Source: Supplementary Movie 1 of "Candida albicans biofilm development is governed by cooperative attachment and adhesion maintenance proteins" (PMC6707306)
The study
The authors pump medium over the surface of a flow chamber slide, image one location of C. albicans in real time for about 18 h, and compare wild-type cells with mutants in adhesins, regulators and filamentation genes.

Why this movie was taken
It is the wild-type reference (strain CAI4 + URA, untreated). Single-panel time-lapse dark-field microscopy: cells scatter light and look bright on a dark background; there is no fluorescent reporter. For the first 2 h, YPD medium seeded with 1×10^6 cells/ml recirculates from a 37 °C flask (one image every 2 min). From 2 h on, the medium is cell-free and returning fluid is filtered (one image every 15 min), so the apparent speed changes at 2 h. The slide is at 23 °C; flow runs right to left at a shear of 0.8 dynes/cm2. Clock in hours, upper left (0.10 to 17.75 h). Red scale bar 50 µm.

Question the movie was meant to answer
How do the number, arrangement and shape of wild-type cells on the surface change over time under flow, while cells are being supplied and after the supply stops?

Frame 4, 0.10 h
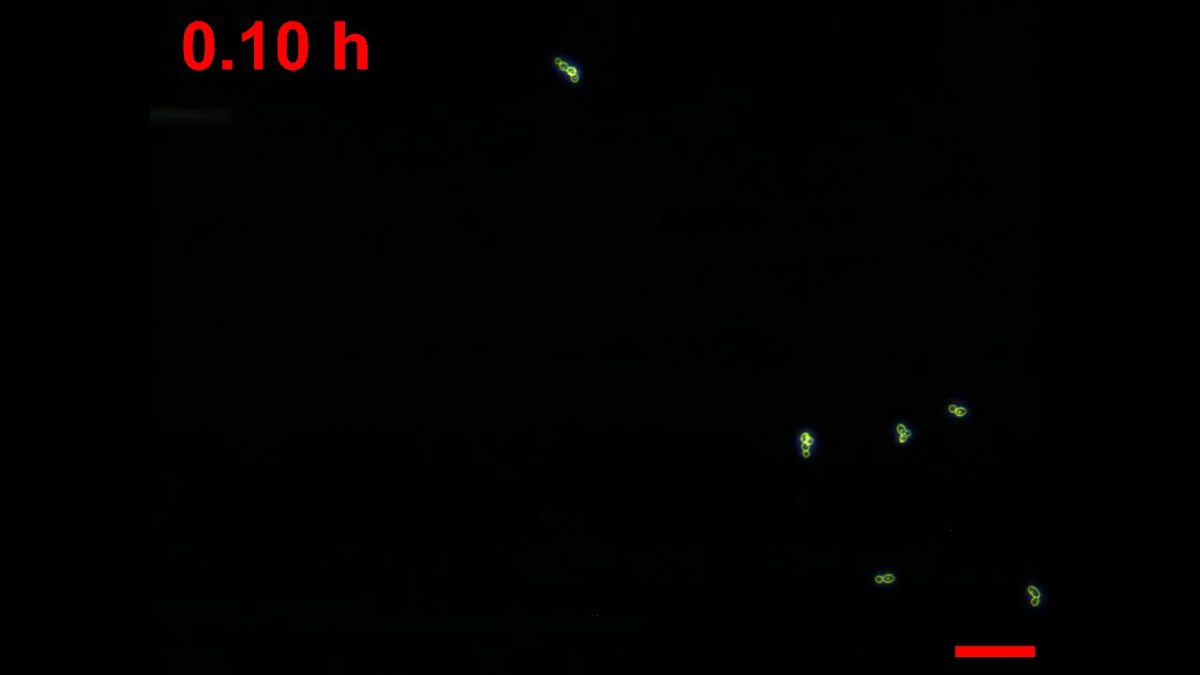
Candida albicans is a fungus that switches between budding yeast and filaments, and it builds biofilms when yeast stick to a surface, multiply and, in many conditions, extend hyphae. Sticking depends on wall proteins: work elsewhere implicates adhesins such as Als1, Als3, Hwp1 and Eap1, largely under regulators such as Bcr1 and Efg1, with filamentation programmes supplying both hyphae and hypha-associated adhesins. Under flow, each cell must bond to the slide faster and more strongly than drag pulls it off, so surface numbers reflect arrival, attachment, division and detachment together. Stopping the cell supply at 2 h should help separate seeding from growth and loss of the cells already bound.

At 0.10 h colonization has barely begun: six small groups of about two to five cells sit on otherwise bare slide. All are yeast, round to oval and roughly 5 µm long, with bright rims where the wall and cell edge scatter light; no filaments are visible. Unequal-sized neighbours in the pairs suggest mothers with attached buds, so these groups probably arrived as budding units rather than assembling here. The faint streak aligned with the flow is probably a cell swept past during the exposure. One frame cannot show how firmly any group is held.

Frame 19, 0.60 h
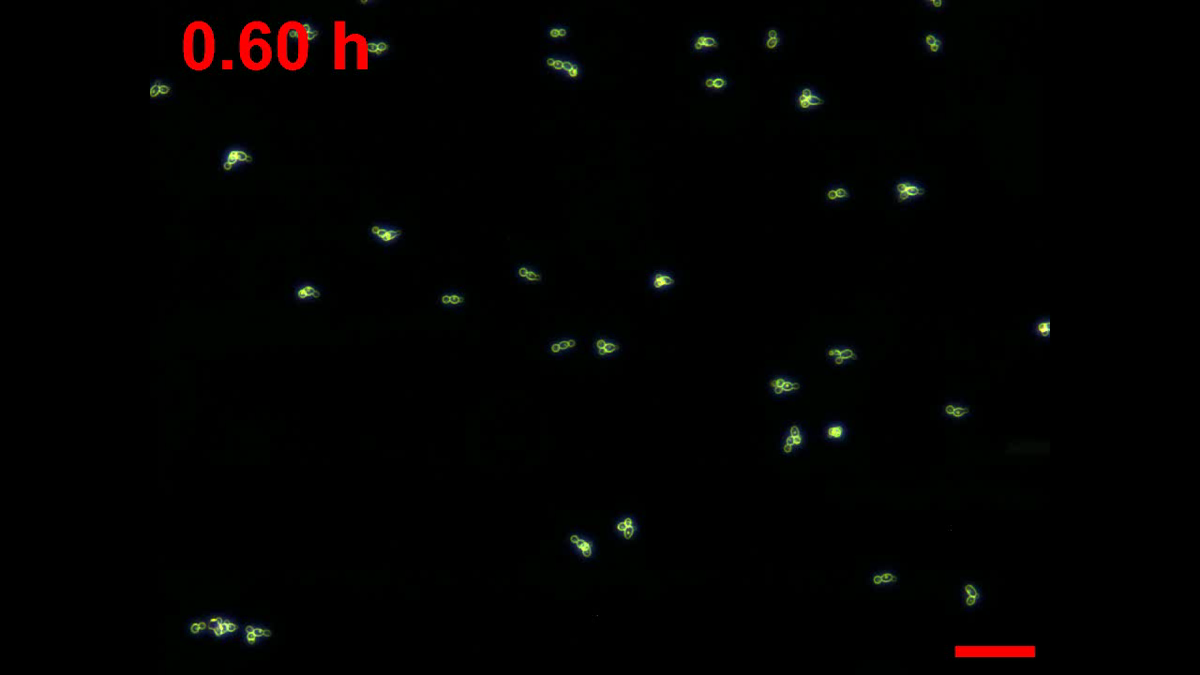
Seeding from the flow now drives colonization: groups rise from six to about 35 in half an hour, too fast for division, since yeast of this species typically need an hour or more per doubling. Groups turn up at a fairly steady pace on bare slide, already as sets of roughly two to five cells, which supports the earlier idea that they arrive as budding units. Most then stay put, so their bonds withstand the drag.

Some attachments are provisional. One original group shifted about 40 µm downstream and then held; another pivoted and crept several micrometres. A third left its place late, and a compact cluster now sits about 40 µm downstream, either the same group or a new arrival. Adhesins probably let weak contacts slip and re-form.

The bound cells also seem to grow. Two original pairs now carry small outgrowths on the upstream side, probably new buds, though early germ tubes cannot be excluded. No true hyphae are visible.

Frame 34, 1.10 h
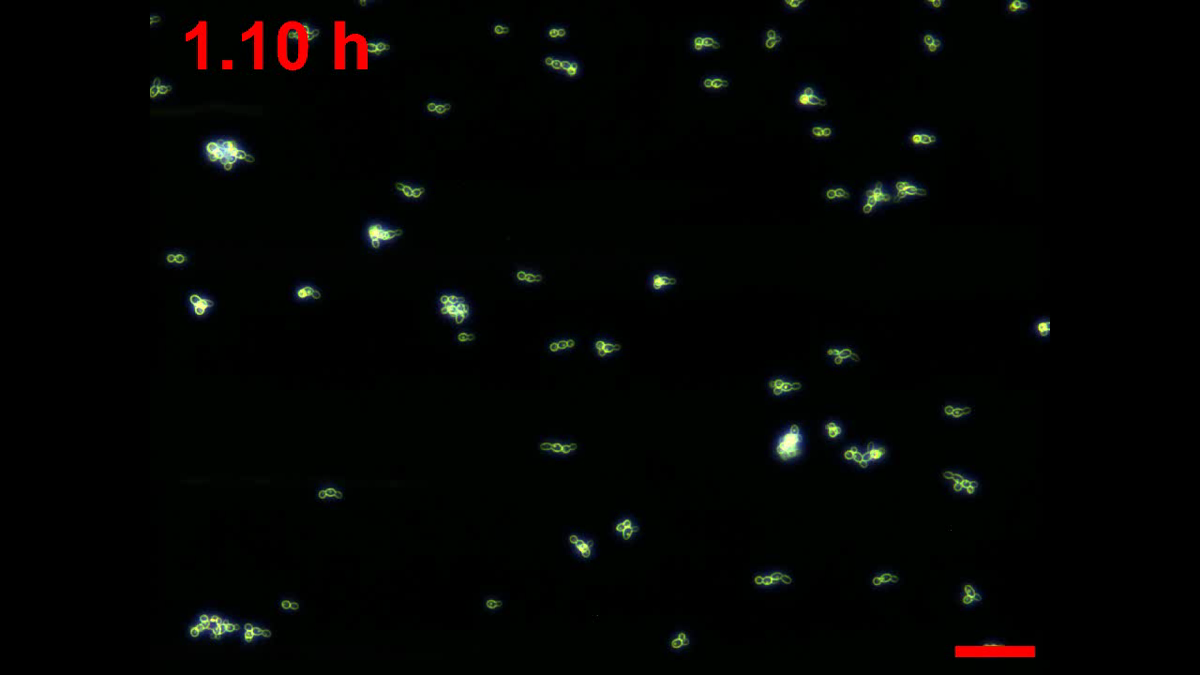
Seeding continues, but flow-borne cells now also stick to cells already on the slide. Separate groups rise from about 35 to the low fifties, and essentially every earlier group keeps its place, so detachment was minor here.

At least five resident groups enlarge in abrupt steps within minutes, far too fast for division. One small group gains cells near 0.73 h and again by 0.97 h, another jumps by 0.87 h, a third becomes a bright, crowded pile around 0.93–1.00 h, and a fourth gains a cluster at its downstream end by 1.03 h. Since residents cover only about 1–2.5% of the slide, direct hits by chance should give perhaps two such events, not five or more. They probably intercept cells skimming past; in this flow system wild-type cells were seen rolling along the surface before attaching (PMC5715965). Cell–cell adhesins (Als proteins and Eap1 are candidates) may then hold them. Clumping starts as aggregation, not clonal growth.

Growth is slower: several upstream outgrowths swell into oval cells with narrow necks, favouring buds over the germ tubes left open earlier. No hyphae are visible.

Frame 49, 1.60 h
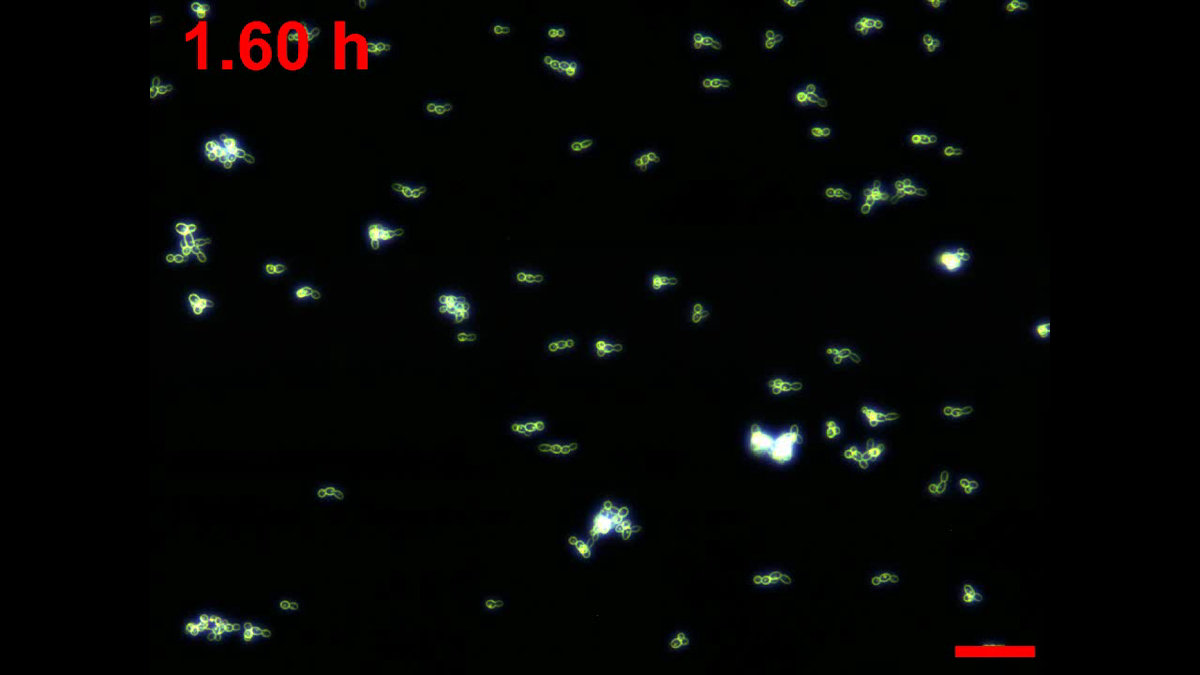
Cell–cell capture now adds biomass faster than seeding of bare slide, so the population is turning into a few large clumps among many small groups. About ten groups settled on open slide, bringing the total to the low sixties, while abrupt gains on residents were more frequent; almost all earlier groups held.

The largest clump gains a downstream lobe by 1.17 h, blurred at first, so probably raised above the slide; it then thickens until about 1.43 h. Another resident gains cells by 1.27 h and again at 1.50–1.57 h, when a string of cells reaches its downstream neighbour. A cluster new at 1.43 h is brighter within minutes. Capture probably feeds itself: a taller pile reaches more passing cells, exposes more adhesive wall and slows flow in its lee. Intense scatter suggests stacking but hides cell numbers.

One chain of about five cells split into two adjacent groups between 1.40 and 1.43 h, with both parts retained. A faint flow-aligned streak touches the site in the same frame, so a collision is likely, although mother–daughter separation could have made the chain easier to break. Growth remains modest, and no hyphae are visible.

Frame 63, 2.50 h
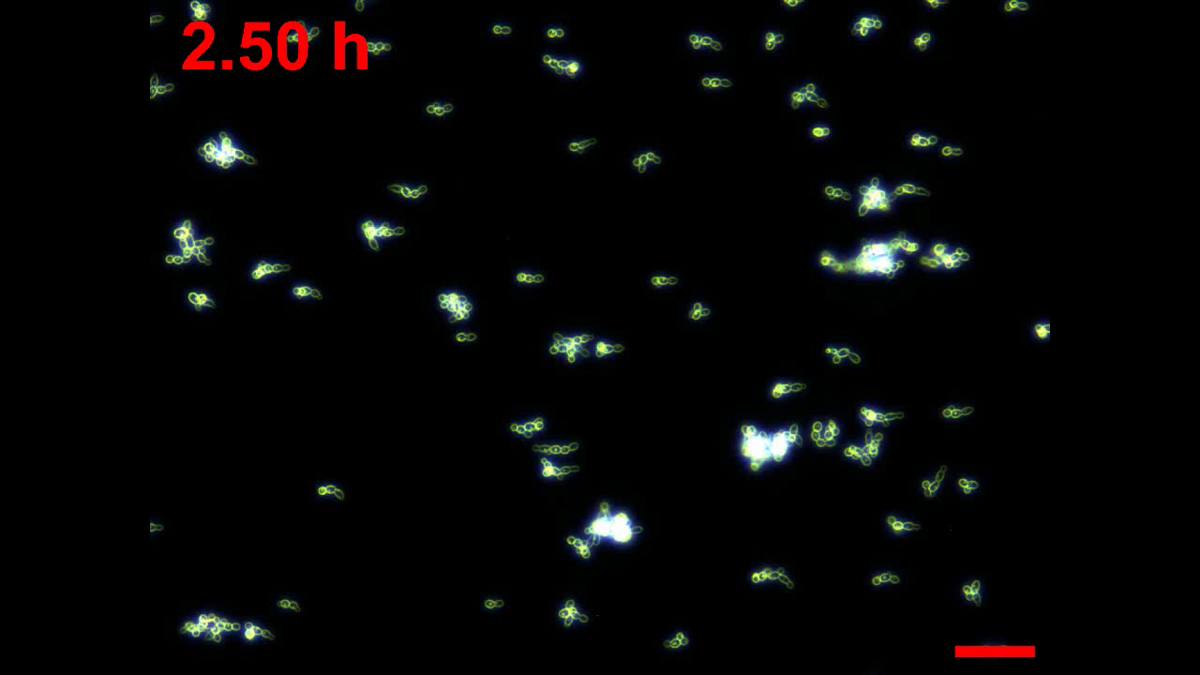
Until the supply ended, capture kept outpacing seeding: only about four groups reached bare slide, while several residents jumped in size, two of them by 1.83 h. The most striking change began at the compact upstream pile. By 1.70 h a blurred second mass hung about 25 µm downstream of it, joined by a thin strand, and by 1.77 h the pile itself had opened into a looser patch. The strand suggests that part of the pile peeled away, or that an arriving aggregate was caught by its end. The two masses separated by about 1.90 h, and the downstream one then gained cells to form a roughly 60 µm aggregate by 2.00 h. Its blurred tail trails with the flow, probably raised off the slide and held mainly by cell–cell bonds.

Between 2.00 and 2.50 h, no clear new groups appear on open slide, as expected once the medium is cell-free. One trio becomes about six cells, perhaps by late capture, budding or both, while another group loses a stacked cell. Most groups hold.

Growth is now clearer: several daughters are longer, mostly on the upstream side, suggesting elongated buds or early pseudohyphae. True hyphae remain unconfirmed.

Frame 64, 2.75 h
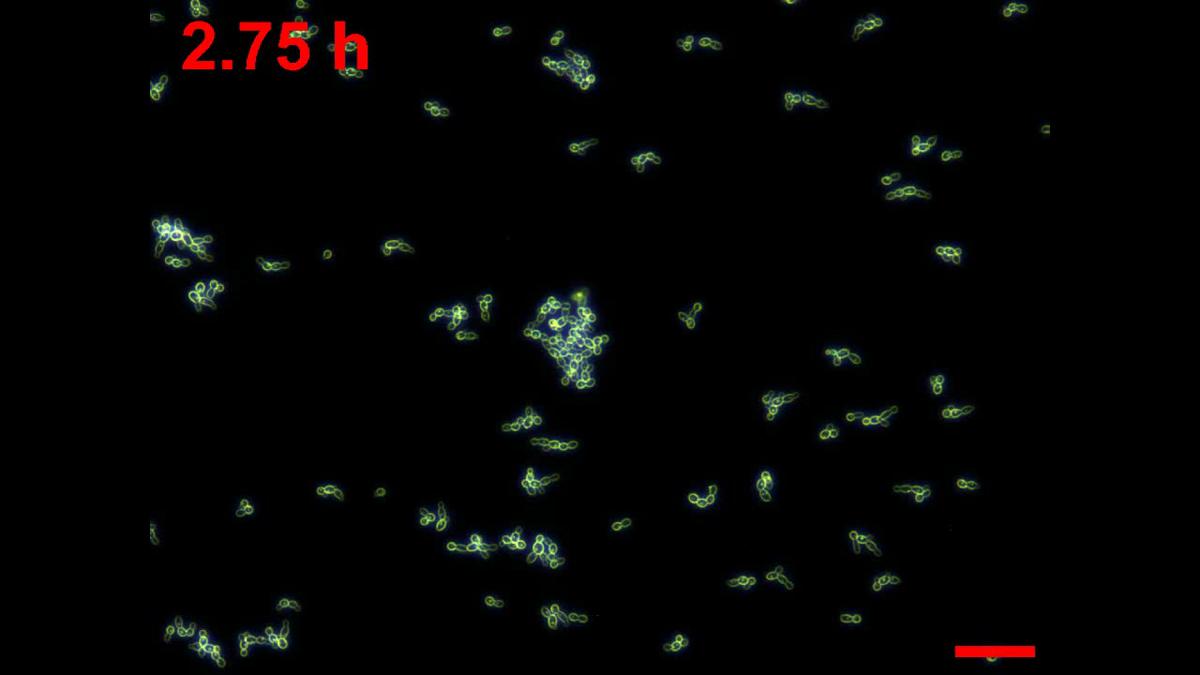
The piled-up biomass has come apart: the cohesion and anchorage of the tall clumps failed, and much of the rest of the surface was reshuffled with them. All the brightest stacks are gone, and most of the sites beneath the largest are nearly bare, so whole clumps detached, not only their upper cells. Piling therefore probably also costs stability, by exposing more cells to drag on few slide contacts. Low groups fared better but were not spared: only a little over a third kept both place and size, and others pivoted, opened, split or vanished.

Some of the released cells seem to have resettled. An open, mostly single-layer patch of several dozen cells, about 50 by 60 µm, now sits where two modest groups were, far too much for 15 min of division. Several new groups lie downstream of a lost clump, probably its fragments. With the supply off, redistribution thus replaces seeding, and group number stays in the low sixties.

That so many groups changed in one interval suggests a brief disturbance such as a bubble or pressure pulse; the frames cannot show which. Cells remain yeast or modestly elongated, without clear hyphae.

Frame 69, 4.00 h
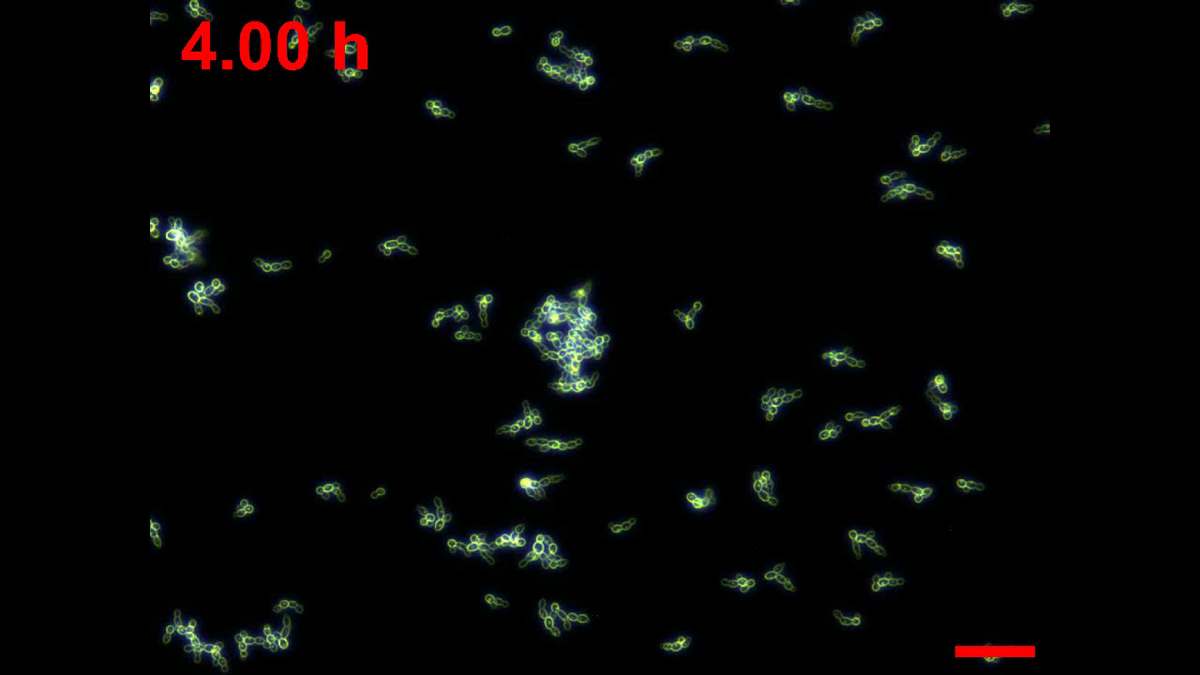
With no cells being supplied, growth in place now adds most of the new cells, slowly. The isolated groups show it best: two lone yeast each acquire a bud, and a nearby pair becomes about three cells. Across 75 minutes most groups gain only a few cells or lengthen their daughters, consistent with slow division on the 23 °C slide. Nearly every group keeps its place and no clear new ones settle, so the losses seen by 2.75 h did not continue at that scale.

Local capture and loss persist. One curved chain abruptly gains bright, stacked cells by 3.25 h and keeps them, while another small group brightens strongly by 4.00 h. These cells probably come from shedding upstream. The large patch's edge piles up at 3.50 h, then flattens and rearranges; a smaller group nearby gains cells then sheds them. Newly captured cells probably have weaker, cell–cell anchorage. Some daughters are longer, but clear hyphae remain absent.

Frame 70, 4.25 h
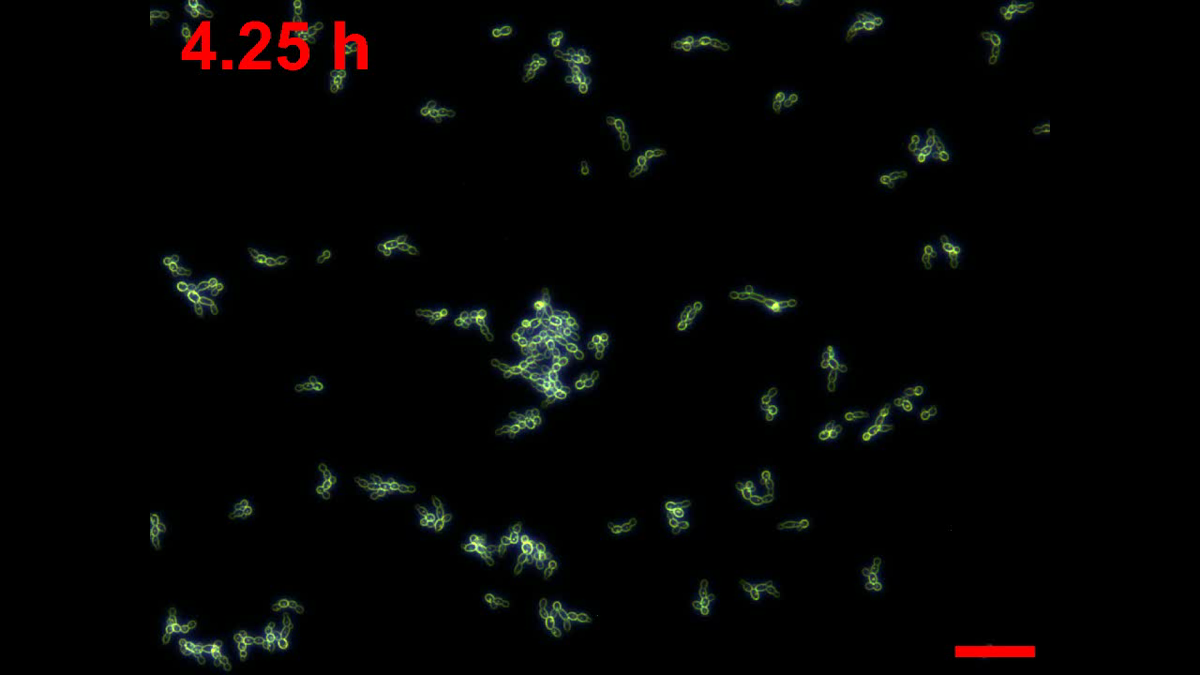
Adhesion is being tested again: within 15 minutes much of the population was reshuffled, far too fast for division. Many groups shifted, turned, opened or split, yet others, including chains near the upstream and downstream edges, kept their place and shape. So bond strength differs widely between groups, or the force was local.

Stacked cells went first. A bright clump at the downstream edge lost its upper mass, and a small bright group and the chain beside it vanished from below the large patch. That patch stayed bound but rearranged and now has two small groups beside its upstream edge, probably fragments. Other groups appear on previously bare slide, probably resettled residents, so group number stays near sixty.

A second wave this abrupt strengthens the earlier suspicion of intermittent flow disturbances, although mother–daughter separation could have made some groups easier to split. Cells remain yeast or elongated, one newly settled chain containing a narrow, pseudohypha-like cell; clear hyphae are absent.

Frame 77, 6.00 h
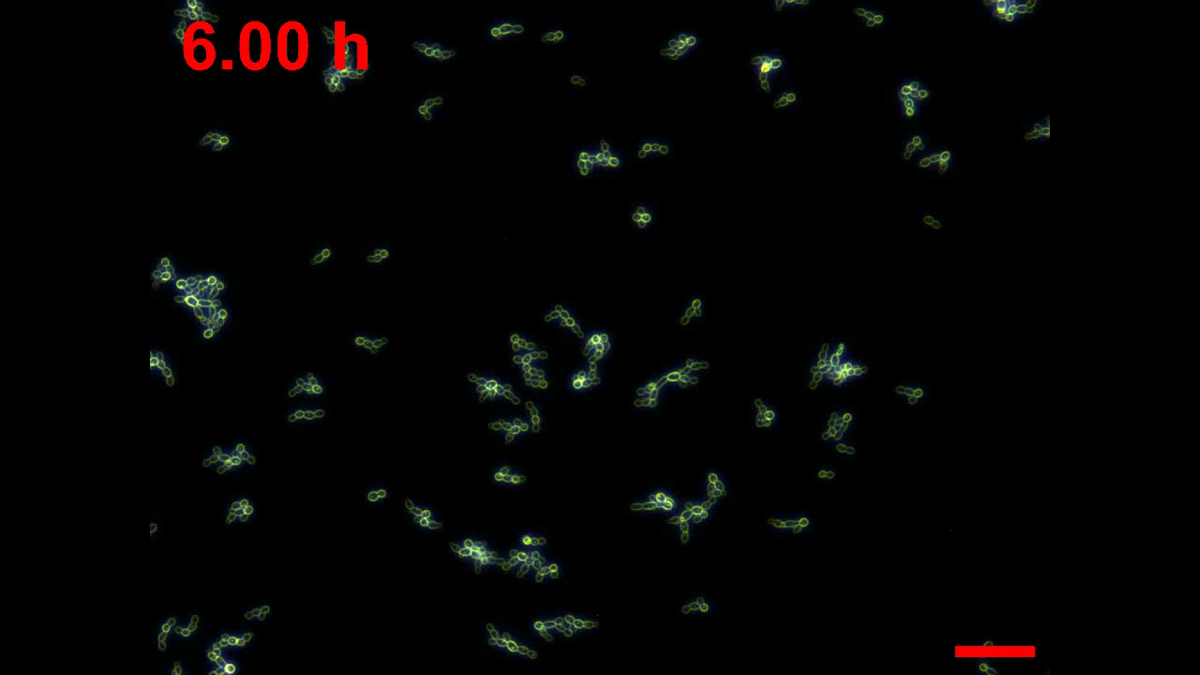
The population is being redistributed in bursts, with fragmentation keeping pace with growth. Groups rearrange by 4.50 h, between 5.00 and 5.25 h, and again between 5.75 and 6.00 h, when about half of them shift or change size each time, but nearly all hold position in between. Constant drag on slowly weakening bonds should release groups at scattered times, so this synchrony further favours intermittent flow disturbances.

The large patch first opens into a ragged ring, then separates into short chains, and by 6.00 h has lost some of them. Its cells were probably linked mostly to one another and only sparsely to the slide. A clump upstream thickens by 5.50 h but is almost gone by 6.00 h. Group number stays near sixty, probably because fragments resettle, although the area they cover falls by about a tenth.

Some anchorage is durable: a cluster near the downstream edge enlarges, probably by capture and budding. A group with a narrow, pseudohypha-like cell holds from 4.50 h and adds oval buds at its ends. Clear hyphae remain absent.

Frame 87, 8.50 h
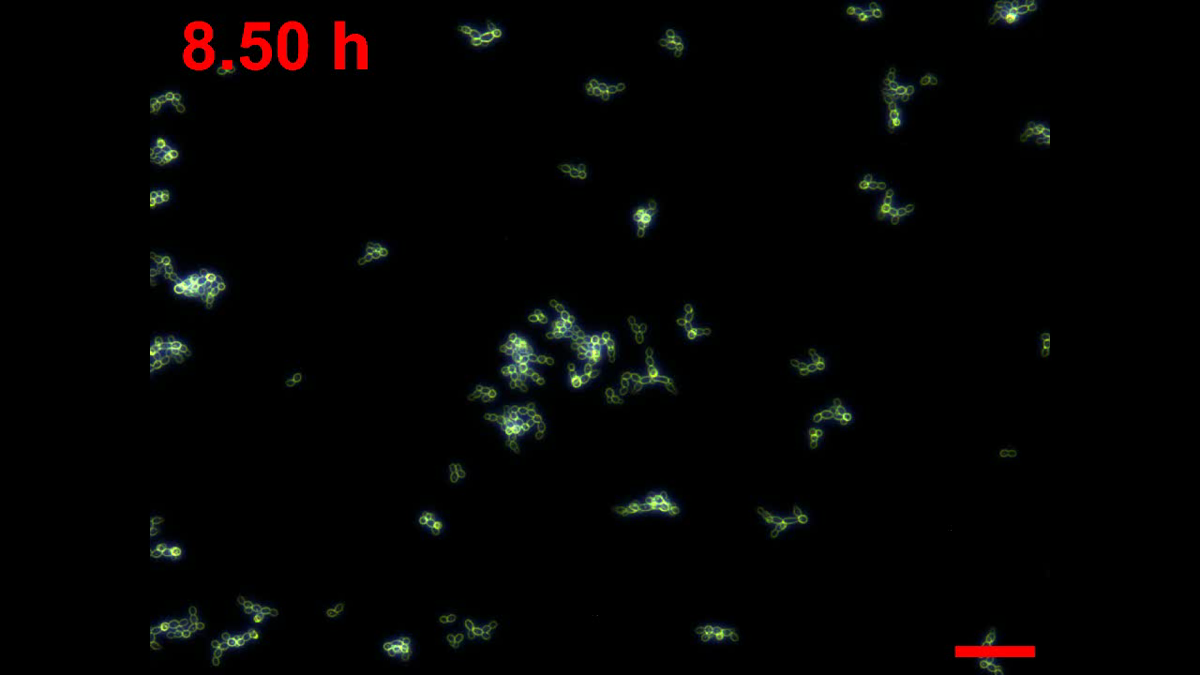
Detachment and growth now alternate: two bursts of loss come first, then a quiet phase in which the surviving clusters fill out in place. Between 6.25 and 6.50 h many groups move or go, and group number falls from about sixty to the high forties, so resettlement no longer balances loss. Between 7.00 and 7.25 h the surface loses nearly a third of its remaining covered area, including most of the large group upstream of the old patch and a broad cluster below it. Group number barely changes this time, because small pieces remain or resettle where larger groups were lost.

From 7.25 h nearly every group keeps its place. Small chains add buds one by one, while the patch's fragments and the cluster near the downstream edge thicken gradually, most clearly by 8.50 h. That gradual pace favours division, with crowded daughters probably pushed upward, although some capture is possible. The fragments' survival shows that some are better anchored than I suggested at 6.00 h.

Most new cells are oval buds; elongated cells are a minority and clear hyphae remain absent.

